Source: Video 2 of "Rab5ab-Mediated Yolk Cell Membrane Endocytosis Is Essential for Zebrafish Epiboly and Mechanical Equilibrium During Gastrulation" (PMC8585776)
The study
The authors ask how plasma membrane turnover in the yolk cell relates to epiboly, the spreading of the blastoderm and its outer enveloping layer (EVL) over the yolk cell. The external yolk syncytial layer (E-YSL) is the yolk cell zone just ahead of the EVL margin.

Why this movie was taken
To follow a marked patch of yolk cell membrane in a living embryo; no knockdown is mentioned. The embryo was soaked in lectin-TRITC, which binds surface glycoproteins and glycolipids, for 5 min at sphere stage. A circular region was laser-bleached in the yolk cell at about 40% epiboly (60 µm from the EVL edge in the caption, 150 µm in the methods). Single panel, confocal maximum projection of a 4 µm stack, every 30 s. HiLo display: grey is lectin signal, blue the lowest pixels, red saturated pixels. The drawn blue circle marks the bleached region; the caption says the red arrow points to the E-YSL, but in the first frame it points to the circle. Orientation is not stated. Scale bar 25 µm according to the caption.

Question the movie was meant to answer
What happens over time to the marked membrane patch and to the lectin signal around it?

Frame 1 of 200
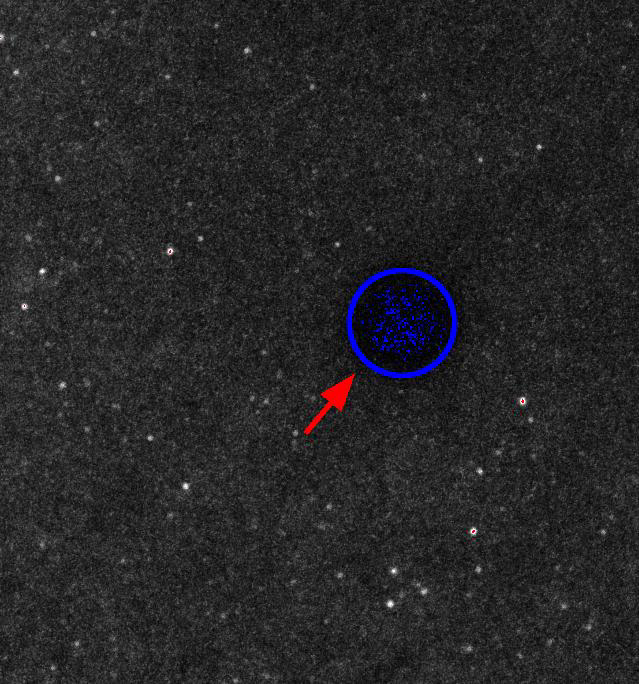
The yolk cell is one giant cell, and the blastoderm and its EVL spread over it during epiboly. From other work, the EVL margin is tightly attached to the yolk cell surface, and a contractile actomyosin band forms in the E-YSL as epiboly proceeds. As the EVL advances, the exposed yolk membrane ahead of it must shrink, and endocytosis in the E-YSL is a proposed route for removing it. Bleaching destroys fluorescence but should leave the membrane and its glycoproteins in place, so the patch works as a fiducial mark. It could refill as labelled molecules diffuse in, travel toward the margin, deform with the surface, or be internalised.

At this moment the yolk membrane still carries a fairly even, dim lectin signal, so much of the label has persisted since sphere stage. The bleached patch is nearly empty of signal, with the lowest values toward its middle, and a slightly dimmer fringe surrounds it, from scattered bleaching or some early exchange. Scattered bright puncta may be endosomes or surface lectin clusters; one frame cannot separate these. No EVL margin or distinct E-YSL band is recognisable, so the direction of epiboly cannot yet be read, and the arrow marks only the patch.

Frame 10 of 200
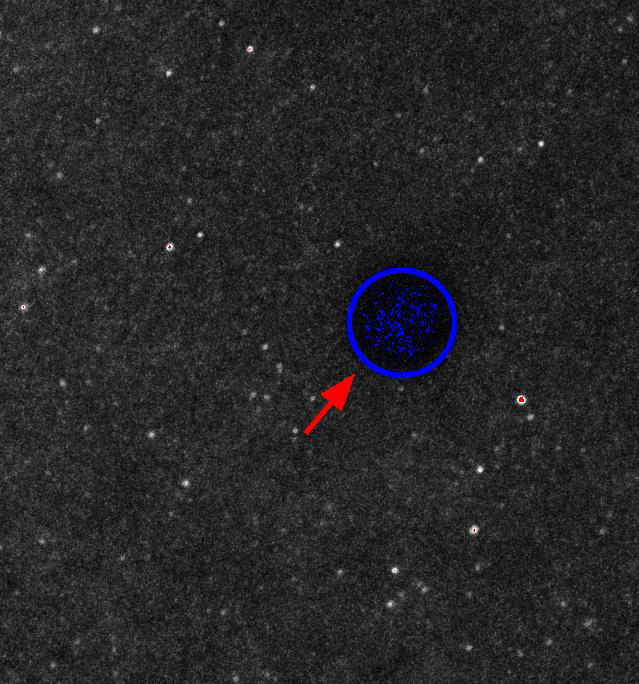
The yolk cell surface is largely quiet over these four and a half minutes, and the marked membrane stays in place as a stable patch. The bleached area is still almost empty of lectin signal, and small shifts among its lowest pixels are no more than frame-to-frame noise. Labelled glycoproteins are therefore not refilling it appreciably, by lateral diffusion or by delivery of labelled membrane from inside. Multivalent lectin probably crosslinks its targets and slows them, and some may also be held by the cortex; this low exchange is what makes the patch a usable fiducial mark.

Most bright puncta keep their relative positions, with only a slight, mostly shared drift, so they seem carried with the surface or cortex rather than transported individually. Several brighten or fade, which could be clustering, trafficking or small focus changes. The patch shows no clear shrinkage or directed travel, and no zone of concentrated endocytosis is recognisable yet.

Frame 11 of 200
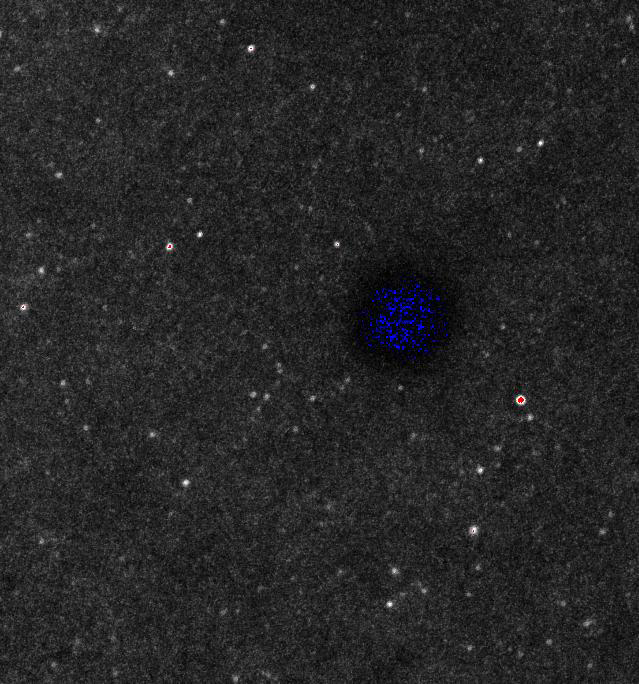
The yolk cell membrane does not visibly change over these 30 seconds. Only the drawn circle and arrow have gone, and the marked patch keeps its place and near-empty centre, so five minutes into the movie labelled glycoproteins have still not refilled it appreciably.

With the outline removed, the patch grades into the surrounding lectin signal rather than ending sharply, and the dim fringe reaches slightly beyond where the circle lay. Bleaching light spreading past the target probably made much of this gradient. Limited mixing of bleached and labelled molecules across the border could add to it, and a fringe that widened while the centre filled would point to diffusion.

The faint puncta beside the patch where the arrow lay were probably just hidden by it, so they are not evidence of new endocytosis. Neighbouring puncta hold their arrangement, and no directed flow or EVL margin is evident.

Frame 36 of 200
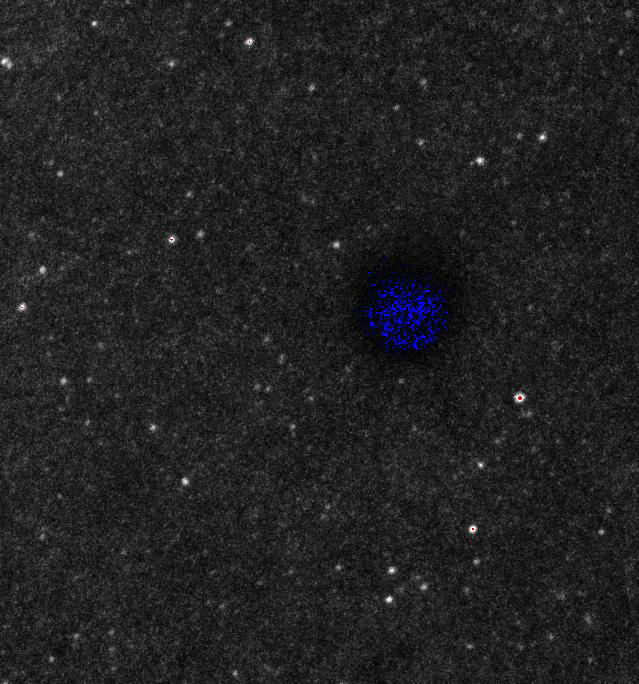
The yolk cell surface is now creeping slowly: over 12.5 minutes the marked patch shifts by about a tenth of its width, and most puncta move with it in the same direction. Surface around the patch moves somewhat faster than surface farther away on either side, so this is probably flow within the yolk membrane or its cortex and not just drift of the whole embryo. About one in eight trackable puncta, including bright ones close to the patch, barely move. They may be deeper vesicles or particles outside the cell; if outside, their stillness says nothing about flow within the yolk surface. Without a visible EVL margin, the movement cannot be called toward or away from it.

The patch remains roughly round, near-empty and equally large, so labelled glycoproteins still exchange little. Its dim fringe is broader on the leading side, but it already was when the outline disappeared and the fringe has not widened since, so uneven bleaching explains it better than mixing. The denser lowest pixels argue against recovery and fit imaging-related fading, since the signal over distant yolk also falls by about a seventh. No concentrated endocytosis is evident.

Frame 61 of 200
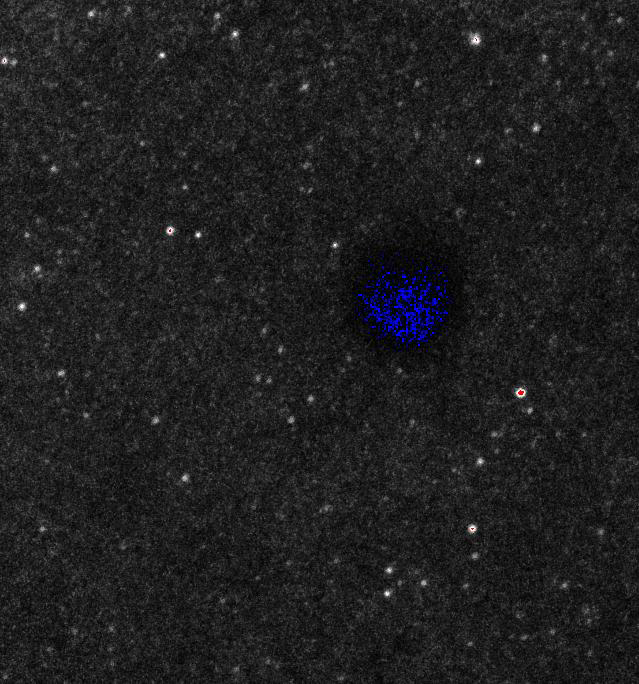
The yolk membrane keeps creeping slowly: over these 12.5 minutes the patch moves a further distance of roughly a tenth of its width, in the same direction as before. Many puncta travel a similar distance with it, while several others, including one right beside the patch, stay nearly fixed. The persistence of both populations strengthens the reading that membrane or cortex slides past a separate layer of vesicles or extracellular particles.

A bright lectin-positive body enters just before the end and moves against the creep, much faster than the patch; it could be a transported vesicle or a particle outside the cell. A fainter one briefly skirts the patch's fringe and then disappears, too fleeting to call endocytosis or delivery.

The patch remains near-empty and roughly round, without clear shrinkage, about 30 minutes into the movie, so labelled glycoproteins still exchange very little. Its fringe remains broader on the leading side. No EVL margin or concentrated endocytosis is visible.

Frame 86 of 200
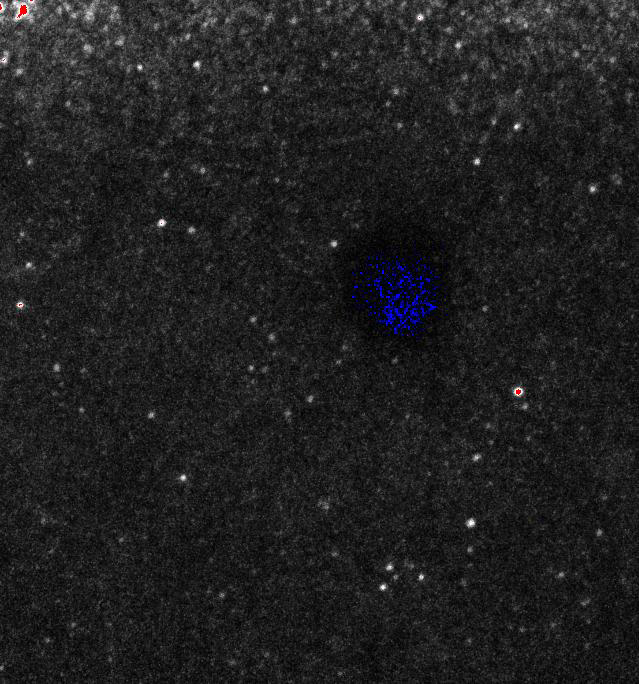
The yolk cell now probably reveals its E-YSL: over these 12.5 minutes, a band of strong, coarse lectin signal dense with puncta spreads into view, from faint to obvious, while the membrane farther out stays dim. That fits the EVL margin advancing close behind, and the intensely labelled bodies at the band's outer corner could be part of it, though no cell border is resolved. Folded membrane, lectin-filled endosomes or both could concentrate signal here; a tilt of the surface within the thin imaged slab could also contribute.

The yolk surface now converges on this zone from both sides. The marked patch and most puncta beyond the band keep creeping toward it, with some slip along it, while puncta inside the band move the opposite way, increasingly fast. The creep can therefore be read as animalward, matching the cortical actomyosin flow from the vegetal yolk toward the margin known from other work (PMC12912265), although no actin or myosin is labelled here. Other puncta still stay put. The patch remains near-empty, has kept its area and has not reached the band. Its broader fringe faces the band, as it has from the start, so uneven bleaching is likely, with perhaps some stretching. Uptake of the patch itself is not visible.

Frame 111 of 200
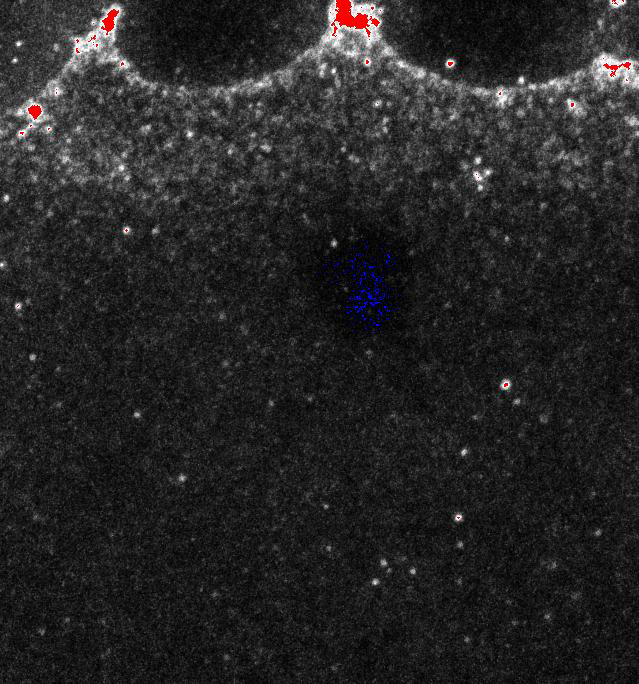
The EVL front now comes into view, confirming that the punctate band ahead of it is the E-YSL, as the arrow marks midway through. Several EVL cells appear, their scalloped edges advancing over the yolk by about two-thirds of a patch width in the last six minutes. Lectin signal is strongest where neighbouring cells meet, perhaps in folded or stacked membrane.

The E-YSL travels with this front: a cluster of puncta inside it moves away from the animal side, somewhat slower than the EVL edge, so the zone between them narrows. Its coarse, brightening signal fits crumpled or internalised membrane, but does not separate the two.

The patch's animalward creep ends about halfway through, and a slow vegetal return begins. Its larger movement is along the margin, by about a third of its width, shared with the yolk surface around it but much weaker far out; the gap closes chiefly by EVL advance. The patch also starts to shorten before the coarse E-YSL texture reaches it: its animal border moves vegetally while its vegetal border stays nearly in place, so its animal-vegetal extent falls by about a fifth. Compression therefore begins ahead of the visible band. Its uptake is still not visible.

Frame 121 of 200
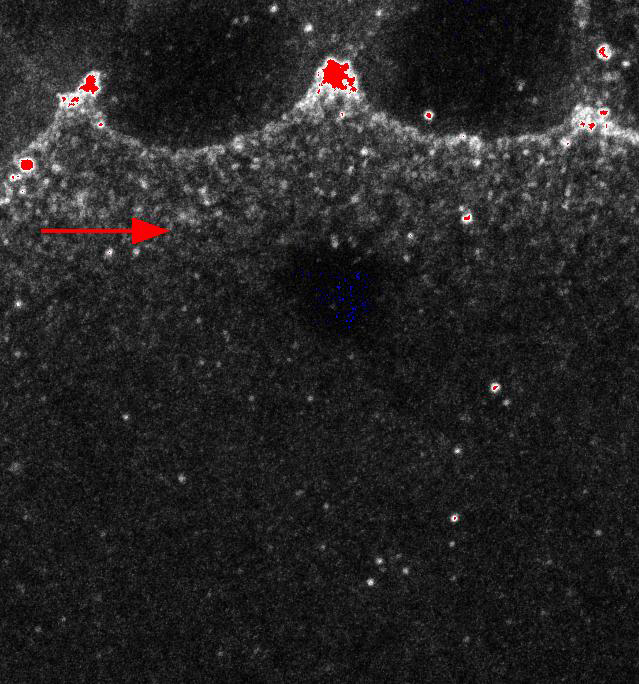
The EVL keeps advancing, by about half a patch width in five minutes, and the yolk surface ahead is compressed along the animal-vegetal axis. Vegetal displacement falls with distance from the margin: EVL edge most, E-YSL puncta less, puncta just beyond and the patch less again, distant puncta almost none. Such a gradient fits contraction of the E-YSL, probably actomyosin-driven as known from other work, although push from the advancing EVL could contribute.

Within the E-YSL, a loose group of puncta draws together into one or two bright spots, consistent with crumpling membrane or clustering endosomes; a focus change could contribute.

The patch also keeps shifting along the margin, past a fixed punctum, and now lies right at the E-YSL's vegetal border. Its animal side has flattened and broadened along the margin, while its vegetal border stays in place. Its core has fewer lowest pixels, perhaps from slight refilling, but the patch remains distinct, without visible uptake.

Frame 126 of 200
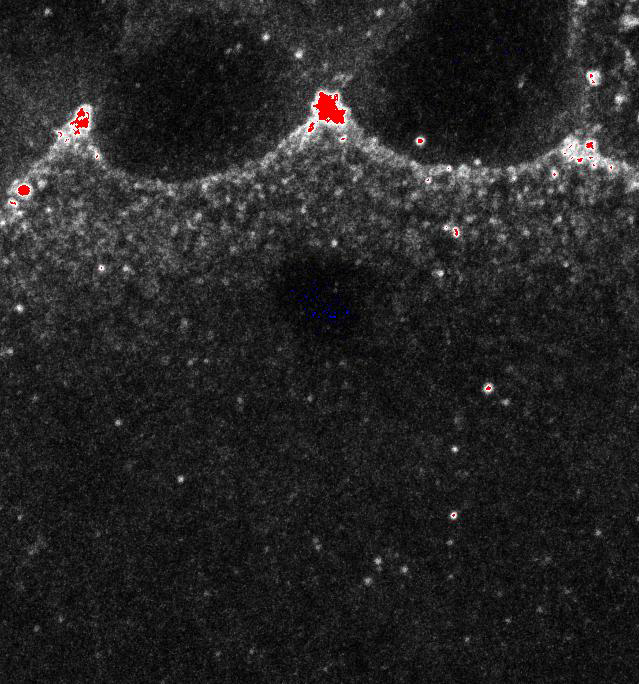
The E-YSL keeps shortening along the animal-vegetal axis as the EVL advances over it. In 2.5 minutes the EVL edge moves by a little over a quarter of the patch width; E-YSL puncta move from about nine-tenths as far close to the EVL to about half as far near the band's vegetal border, and distant puncta hardly at all vegetally. Surface ahead of the EVL is therefore being compressed and not simply pushed along intact, consistent with E-YSL contraction combined with membrane folding or removal.

Coarse, punctate lectin signal now reaches the patch's animal edge and flanks, so the marked membrane is beginning to join the E-YSL. The patch shrinks, in breadth along the margin more than in animal-vegetal length, while still shifting along the margin. Its darkest pixels decline unevenly, which could reflect slight refilling or new signal above or below it; it remains distinct, and uptake is not visible.

The bright E-YSL spots described as drawing together stay a separate pair, which weakens the case for progressive coalescence. A punctum beside the patch still barely moves while its neighbours travel, so it probably lies in another layer.

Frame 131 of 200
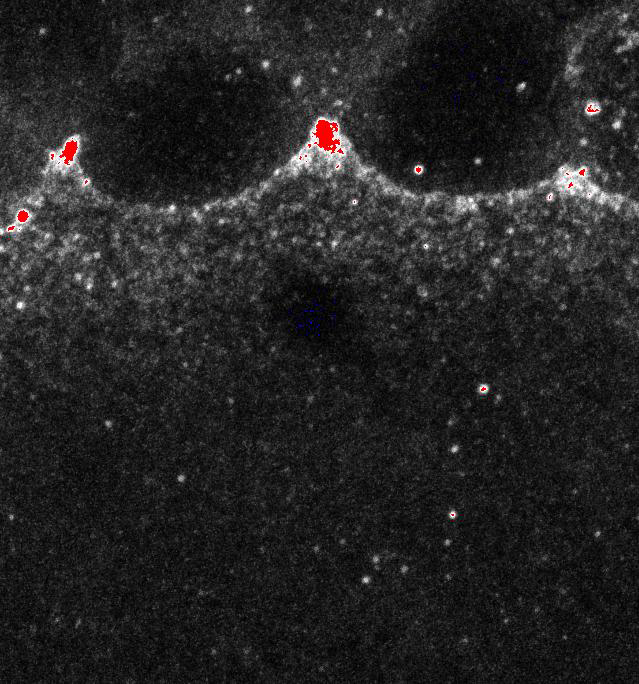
The E-YSL is drawing the marked membrane further into its animal-vegetal compression. The EVL edge advances by about a third of the patch width in 2.5 minutes, at cell middles and junctions alike, while E-YSL puncta close behind the edge's path move about three-quarters as far, those near the band's vegetal border about half, and several distant puncta stay put. Coarse lectin texture now runs along both flanks of the patch, so the E-YSL zone takes in new yolk surface on its vegetal side even as the membrane within it shortens.

The patch is now a rounded remnant roughly half its original width and less sharply edged. Its animal border has moved vegetally while its vegetal border has hardly moved, so it is shortening more than travelling. Compression, mixing at the border, or labelled folds and vesicles overlapping it could each do this; its core remains distinct, and bleached membrane taken inside would be invisible.

The brighter E-YSL spot vanishes within 30 seconds while its dimmer partner persists without brightening, which argues against fusion. It probably left the imaged slab or detached, perhaps as a vesicle moving deeper, but this does not demonstrate endocytosis.

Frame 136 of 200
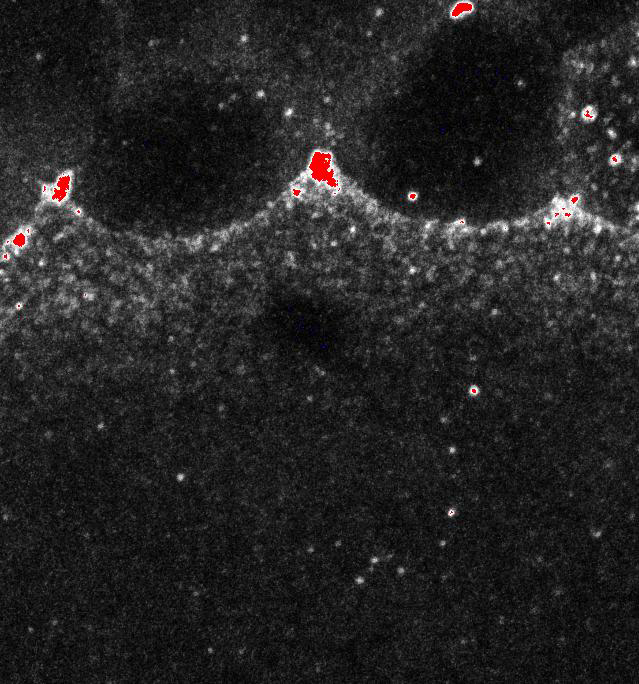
The E-YSL nearest the EVL now travels almost as one with it, and much of the animal-vegetal shortening falls farther out, where the marked membrane lies. In 2.5 minutes the EVL edge advances by about a quarter of the patch width. A punctum just ahead of it keeps pace and one in mid-E-YSL moves about four-fifths as far. The patch moves perhaps half as far, and distant puncta barely move vegetally. This fits tight EVL attachment and a contracting yolk cortex, though only a few puncta can be followed.

The patch flattens into an oval along the margin as its animal border moves vegetally more than its far border, and its lowest pixels thin out. Compression, slight refilling or overlapping labelled folds and vesicles remain possible; uptake is not visible.

A punctum within an EVL cell's outline stays fixed while a brighter one travels with the cell. The fixed one was at this place before the EVL arrived, so it is not part of that cell and is probably a particle outside the moving surface.

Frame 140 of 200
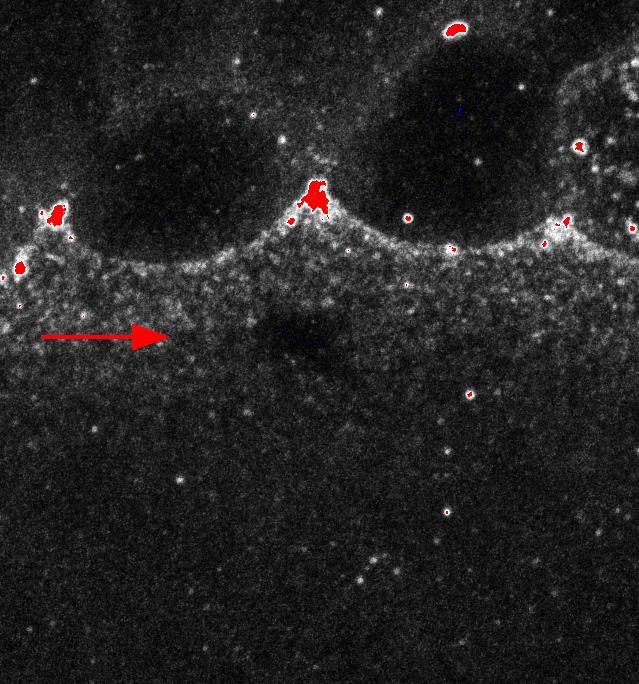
The E-YSL now appears to be incorporating the marked membrane, while animal-vegetal compression continues at a similar pace. Over two minutes the EVL edge advances by about a quarter to a third of the patch width. Trackable puncta close to it keep pace, mid-E-YSL puncta move roughly two-thirds to four-fifths as far, the patch about half as far, and distant puncta hardly at all vegetally. The steady gradient fits a contracting yolk cortex coupled to the EVL, though push from the advancing cells is not excluded.

The arrow returns at the patch's level, and coarse lectin texture extends along its flanks and begins to appear beyond it. The patch's animal border moves while its vegetal border barely does, leaving a flattened, still dark remnant. Gathered membrane alone could produce this shape; local endocytosis may remove some too, but bleached vesicles would be unseen.

One punctum within the E-YSL stays fixed as neighbours pass, so it probably occupies another layer.

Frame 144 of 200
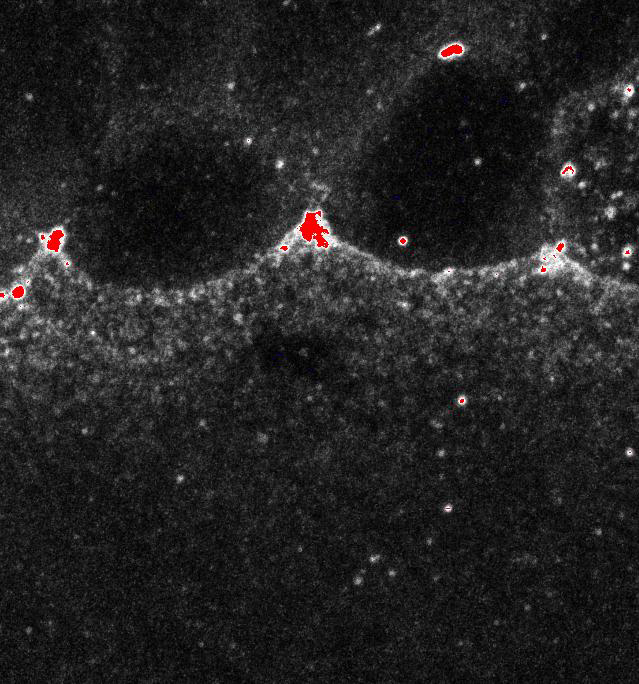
The E-YSL keeps carrying the marked membrane along as it shortens. Over two minutes the EVL edge advances by about a quarter of the original patch width at cell middles, an E-YSL punctum travels about four-fifths as far, and distant puncta barely move vegetally. The persistent gradient again fits a contracting yolk cortex coupled to the EVL. The bright junction nearest the patch advances slightly more than the neighbouring cell middles, by very roughly a fifth, so the scallops there become a little shallower, perhaps as tension evens out along the margin.

The patch's animal border moves about as far as its diffuse vegetal border, leaving a narrow, still dark remnant between coarse lectin-rich flanks. A faint grain of signal now lies within it, which could be an overlying fold, a labelled vesicle beneath or limited mixing. The patch is therefore being compacted within the E-YSL, but its internalisation is not shown.

A bright spot elsewhere in the E-YSL lasts only one frame, too brief to identify as endocytosis.

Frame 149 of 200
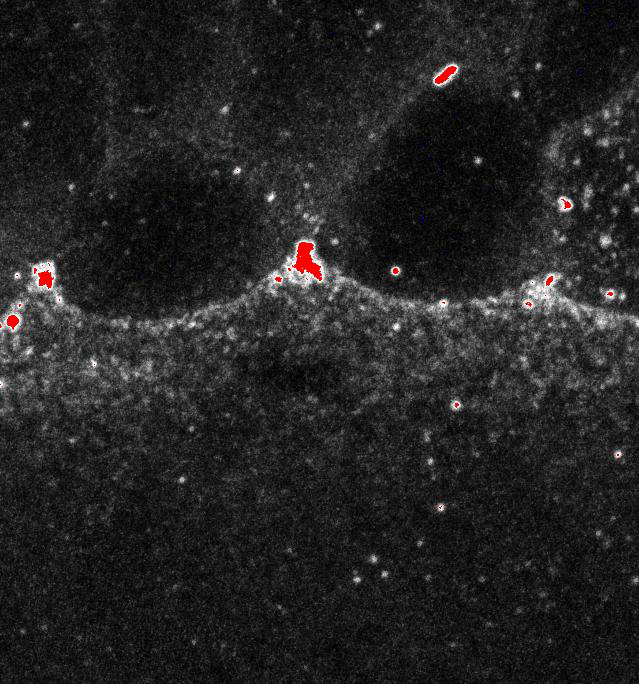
The E-YSL is now compacting the marked membrane to a faint remnant as epiboly proceeds at a steady pace. In 2.5 minutes the EVL edge advances by roughly a third of the original patch width, the patch by about two-thirds as much, and distant puncta little or not at all vegetally. Coarse lectin texture extends vegetally alongside the patch while the band stays about as wide, so the E-YSL keeps gathering new yolk surface as its existing membrane shortens.

The patch has flattened further, and its lowest pixels are gone. Labelled folds or vesicles overlapping it, mixing across its shortened borders, or loss of bleached membrane by endocytosis could each lower its contrast; internalisation is still not shown.

One E-YSL punctum moves about two-thirds as far as the EVL edge while another nearly keeps pace, as expected if shortening increases away from the EVL. Junctions again advance slightly more than cell middles, so the scallops keep flattening slowly.

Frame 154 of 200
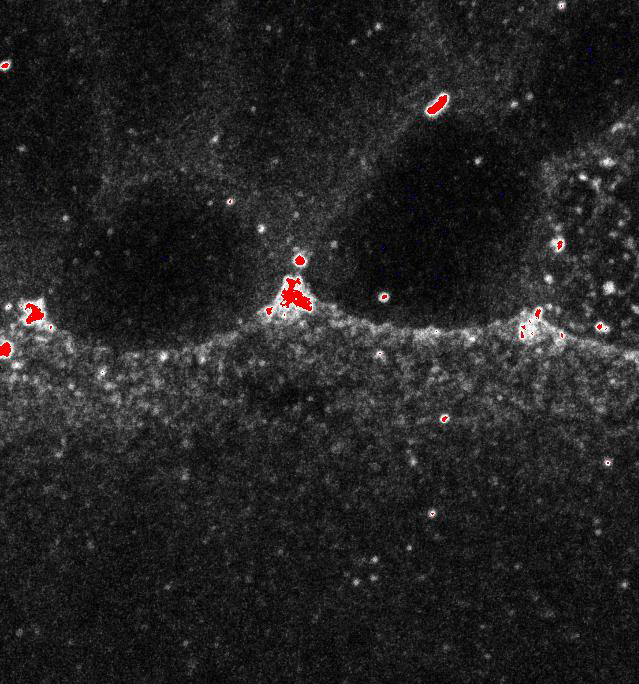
The marked yolk membrane now moves more like the E-YSL around it as both follow the advancing EVL. In 2.5 minutes the EVL edge again gains about a third of the original patch width, and the faint patch remnant travels perhaps four-fifths as far, although its border is too diffuse to measure well. A punctum just ahead of the edge keeps pace, one near the band's vegetal border moves half as far, one beyond it about a quarter, and distant puncta hardly at all. The steepest compression therefore probably lies around the vegetal border, where new yolk surface is being gathered.

The remnant is still darker than its lectin-rich flanks but lower in contrast; crumpling, mixing, overlap and uptake remain unresolved.

At the EVL junction nearest the patch, a bright body separates from the trailing end and then stays almost still as the junction moves on. It may be shed labelled membrane, or a particle in another layer that the junction had hidden.

